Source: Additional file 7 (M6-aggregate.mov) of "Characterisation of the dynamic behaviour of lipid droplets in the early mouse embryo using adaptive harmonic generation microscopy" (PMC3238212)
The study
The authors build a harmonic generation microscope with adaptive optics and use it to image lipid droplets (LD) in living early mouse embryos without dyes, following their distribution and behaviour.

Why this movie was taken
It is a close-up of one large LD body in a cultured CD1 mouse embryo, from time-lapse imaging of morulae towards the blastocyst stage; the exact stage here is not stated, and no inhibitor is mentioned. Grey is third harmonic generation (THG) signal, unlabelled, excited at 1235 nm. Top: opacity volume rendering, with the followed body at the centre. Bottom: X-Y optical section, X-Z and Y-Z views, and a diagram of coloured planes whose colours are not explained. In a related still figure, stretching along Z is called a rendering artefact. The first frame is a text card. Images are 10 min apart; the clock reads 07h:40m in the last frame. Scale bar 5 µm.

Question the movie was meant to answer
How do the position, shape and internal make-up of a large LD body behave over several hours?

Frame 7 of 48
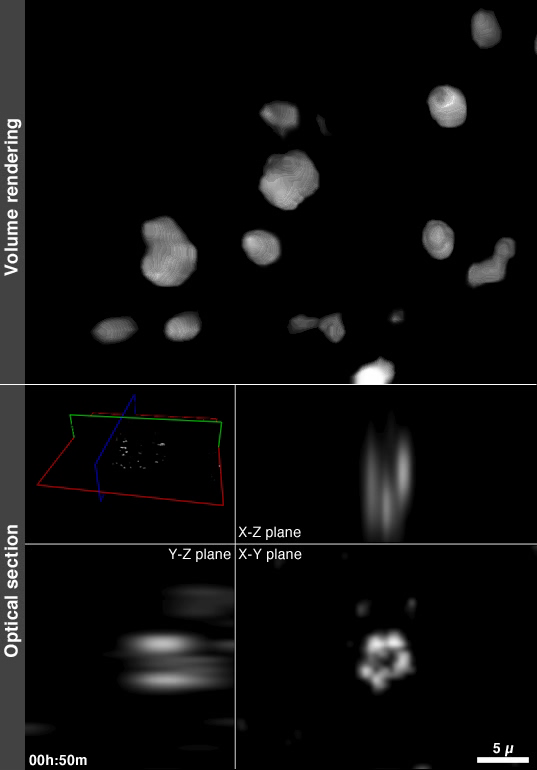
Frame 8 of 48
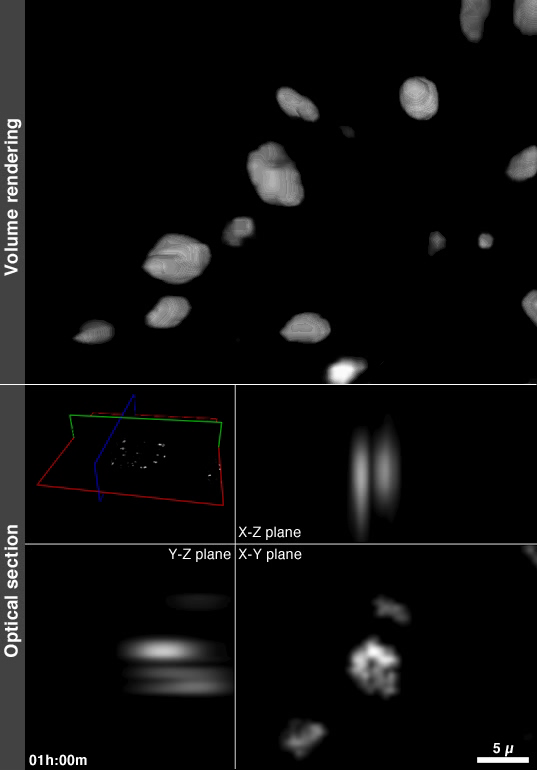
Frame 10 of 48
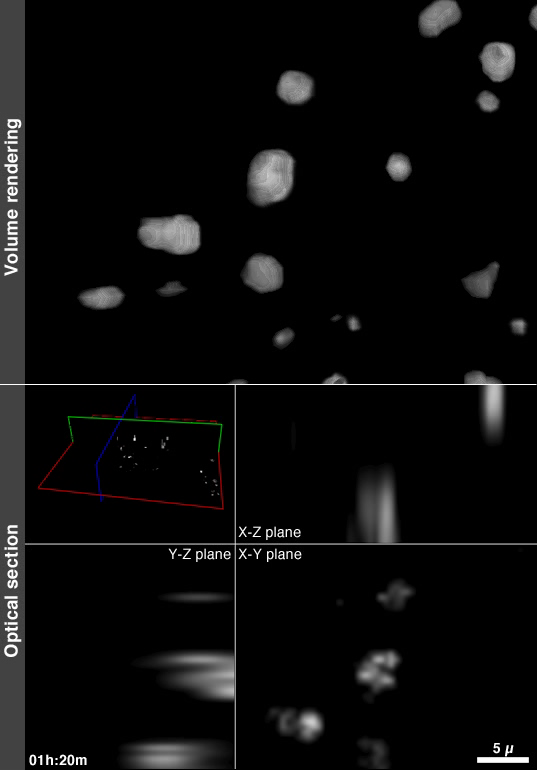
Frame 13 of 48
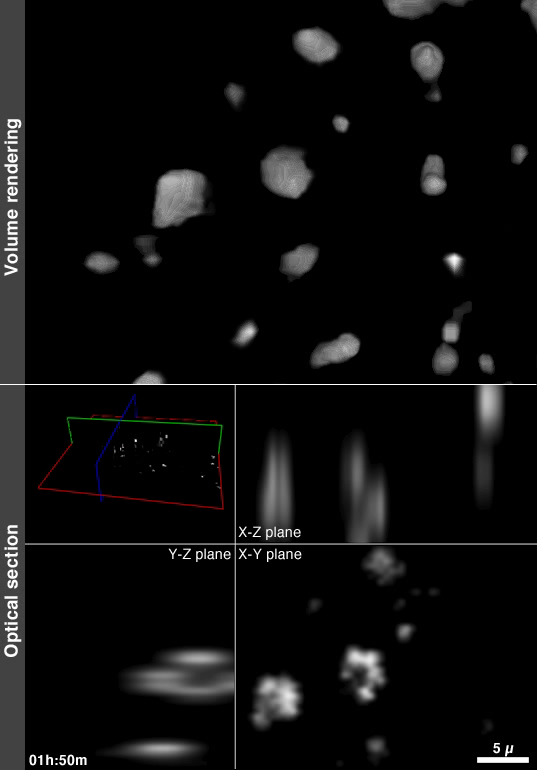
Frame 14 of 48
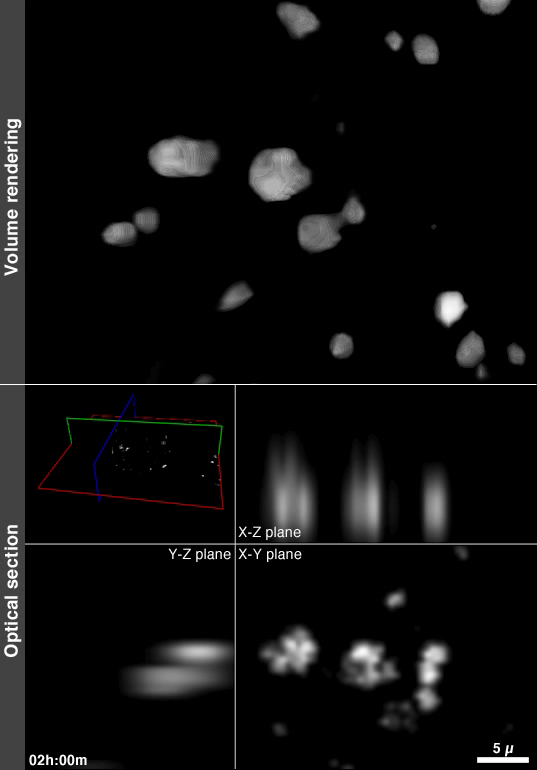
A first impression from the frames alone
A dark core ringed by grains recurs for hours, so the cluster may be built around a lasting non-lipid core seen only in some orientations. Seen: grains surround a dark centre at about 0h50m, 1h50m, 4h10m, 6h00m, 6h50m and 7h30m, with filled or elongated patterns between. The notes favour gaps opening and closing. An alternative is that one dark object, such as an organelle or a pocket of cytoplasm or ER, stays inside and is cut by the section only at some tilts. Established knowledge: third harmonic signal is weak inside uniform material, so the centre could be cytoplasm, an organelle or the inside of a large droplet; ER and mitochondria often contact droplets. Inference: a lasting core could act as the scaffold that lets the cluster recover from near-splitting. Some recurrence by chance is expected when six to ten grains repack.

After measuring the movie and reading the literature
Dark centres in fat-droplet clumps: probably packing gaps
In one clump of fat droplets followed in a living mouse embryo, two of 47 time points show a deep closed ring with a dark middle among the six reported, and the pattern over time fits shifting gaps between droplets better than a lasting object at the centre, although no test here could look for such an object directly.

Two tests that the lasting-core claim needs cannot be run: searching raw stacks for an enclosed dark volume, and identifying what fills it. Axial blur here is about 6 µm on the displayed scale, z-steps were 1-3 µm, the plane is chosen in each frame, and nothing but THG is shown.

Seen: lipid droplets in this one embryonic cluster form changing patterns, occasionally rings. Of six named frames, two (7 and 47) are deep closed rings, two (13, 38) are open on one side and two (27, 43) are shallow. Frame 2, not named, has a closed pit. Over 47 images, five reach a ring score of 0.20: 3 of 15 early, 0 of 20 in the middle, 2 of 12 late.

A core lasting the whole movie is disfavoured. Rings do not persist between frames (autocorrelation -0.10, p 0.70), though rotation or plane choice could do the same; ring score rises with area and grain number. I simulated random adhesive packings matched to each period's area and elongation. Over the whole series, no core is best at both blurs tried: log-likelihood -77.4 against -83.6 or lower with a core at 6 µm, and -80.9 against -86.2 or lower at 2.5 µm.

Results against my reading: without a core, at 6 µm blur, deep rings are under-predicted early (6% against 3 of 15) and late (2% against 2 of 12), and weaker rings over-predicted in the middle (52% against 3 of 20 at 0.10). For early frames alone a 0.4 µm core fits slightly better at 6 µm blur (-24.5 against -27.1), though not at 2.5 µm. The preference for no core rests mostly on the middle period, when the body is elongated and an off-centre core was not modelled. Earlier unmatched simulations included cored packings about as close to the data as coreless ones. So chance packing is the simplest account, not a proven one, and a small or temporary early core stays open (8%).

Repetition is untested: three other movies are too coarse, and neighbouring clusters are mostly out of plane. X-Z panels show dark slots in ring frames and in non-ring frame 8.

The source paper already reports apposed droplets that jostle without fusing, and Fig. 4D'' shows gaps between them. Known clustering mechanisms act droplet to droplet, through CIDEA and AUP1; neither was tested here. The nearest true core is in Pex3-overexpressing yeast. What is new is only a count.

Verdict: shifting gaps in one jostling cluster, about 75%; whole-movie core, about 5%.

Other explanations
1) Core lasting all 7 h 40 min (finding's reading), about 5%. For: two deep rings 6 h 40 min apart of fairly similar rim radius (1.39, 1.20 µm); early and late rings exceed the no-core prediction at 6 µm blur. Against: 0 of 20 middle frames reach 0.20, where cores of 0.4-0.9 µm predict 16-36% at 6 µm blur and 15-54% at 2.5 µm; lower whole-series likelihood at every core size tried. A core pushed off-centre or out of plane in the elongated phase was not modelled.
2) Small or temporary core, mainly early, about 8%. For: early-period fit at 6 µm blur. Against: not favoured at 2.5 µm blur; no label.
3) Large droplet with bright interface and dark interior (frame 47 only), about 5%. For: neat ring after a bright body. Against: uneven rim (CV 0.30); 7h40 shows an irregular body. Fusion in blastocysts is known (PMC9256688), so it is not excluded.
4) Plane choice, rendering or display alone, about 5%. The grains themselves are real (LipidTox confirms aggregates), but which frames look ringed depends on the plane.
5) Encounter with or switch to another body around 2h00-2h30 (area 11.1, 13.9, 20.7, 8.8 µm² in frames 14-17) would break continuity of any core; about 2% as the sole explanation, unresolved.

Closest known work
PMC3238212 (opened, source), nearest: same aggregates and jostling; it does not analyse rings. What is left as new is only a count of ring-like sections in one cluster.
PMC4920167 (opened, passages): CARS counts droplet clusters in mouse eggs and embryos against random positions; nothing on cluster interiors in those passages.
PMC9256688 (opened, passages): droplets cluster then fuse through CIDEA at droplet contacts; differs by fusion.
PMC3764060 (opened, passages): AUP1 on droplets induces clustering in cultured cells.
PMC12238565 (opened, passages): peroxisome clusters surrounded by droplets in Pex3-overexpressing yeast; nearest true core, other organism, forced expression.
PMC12669909 (opened, passages): review of droplets in oocytes and embryos, with EM; no core in those passages.
PMC8801006 (opened, passages): droplet aggregation and ER disruption in mouse oocytes; no ring in those passages.

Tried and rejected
A filled-pit measure alone missed open rings, so a rim-versus-centre score was added. Two simulation runs used bodies that were too small and did not match elongation; their agreement with the no-core model was not decisive, so a matched run was added. It still favours no core overall but exposes misfit in single periods. The first grain-size measurement was spoiled by label text and redone. X-Z panels could not test for a cavity. Literature searches found no cored droplet cluster in mouse embryos.

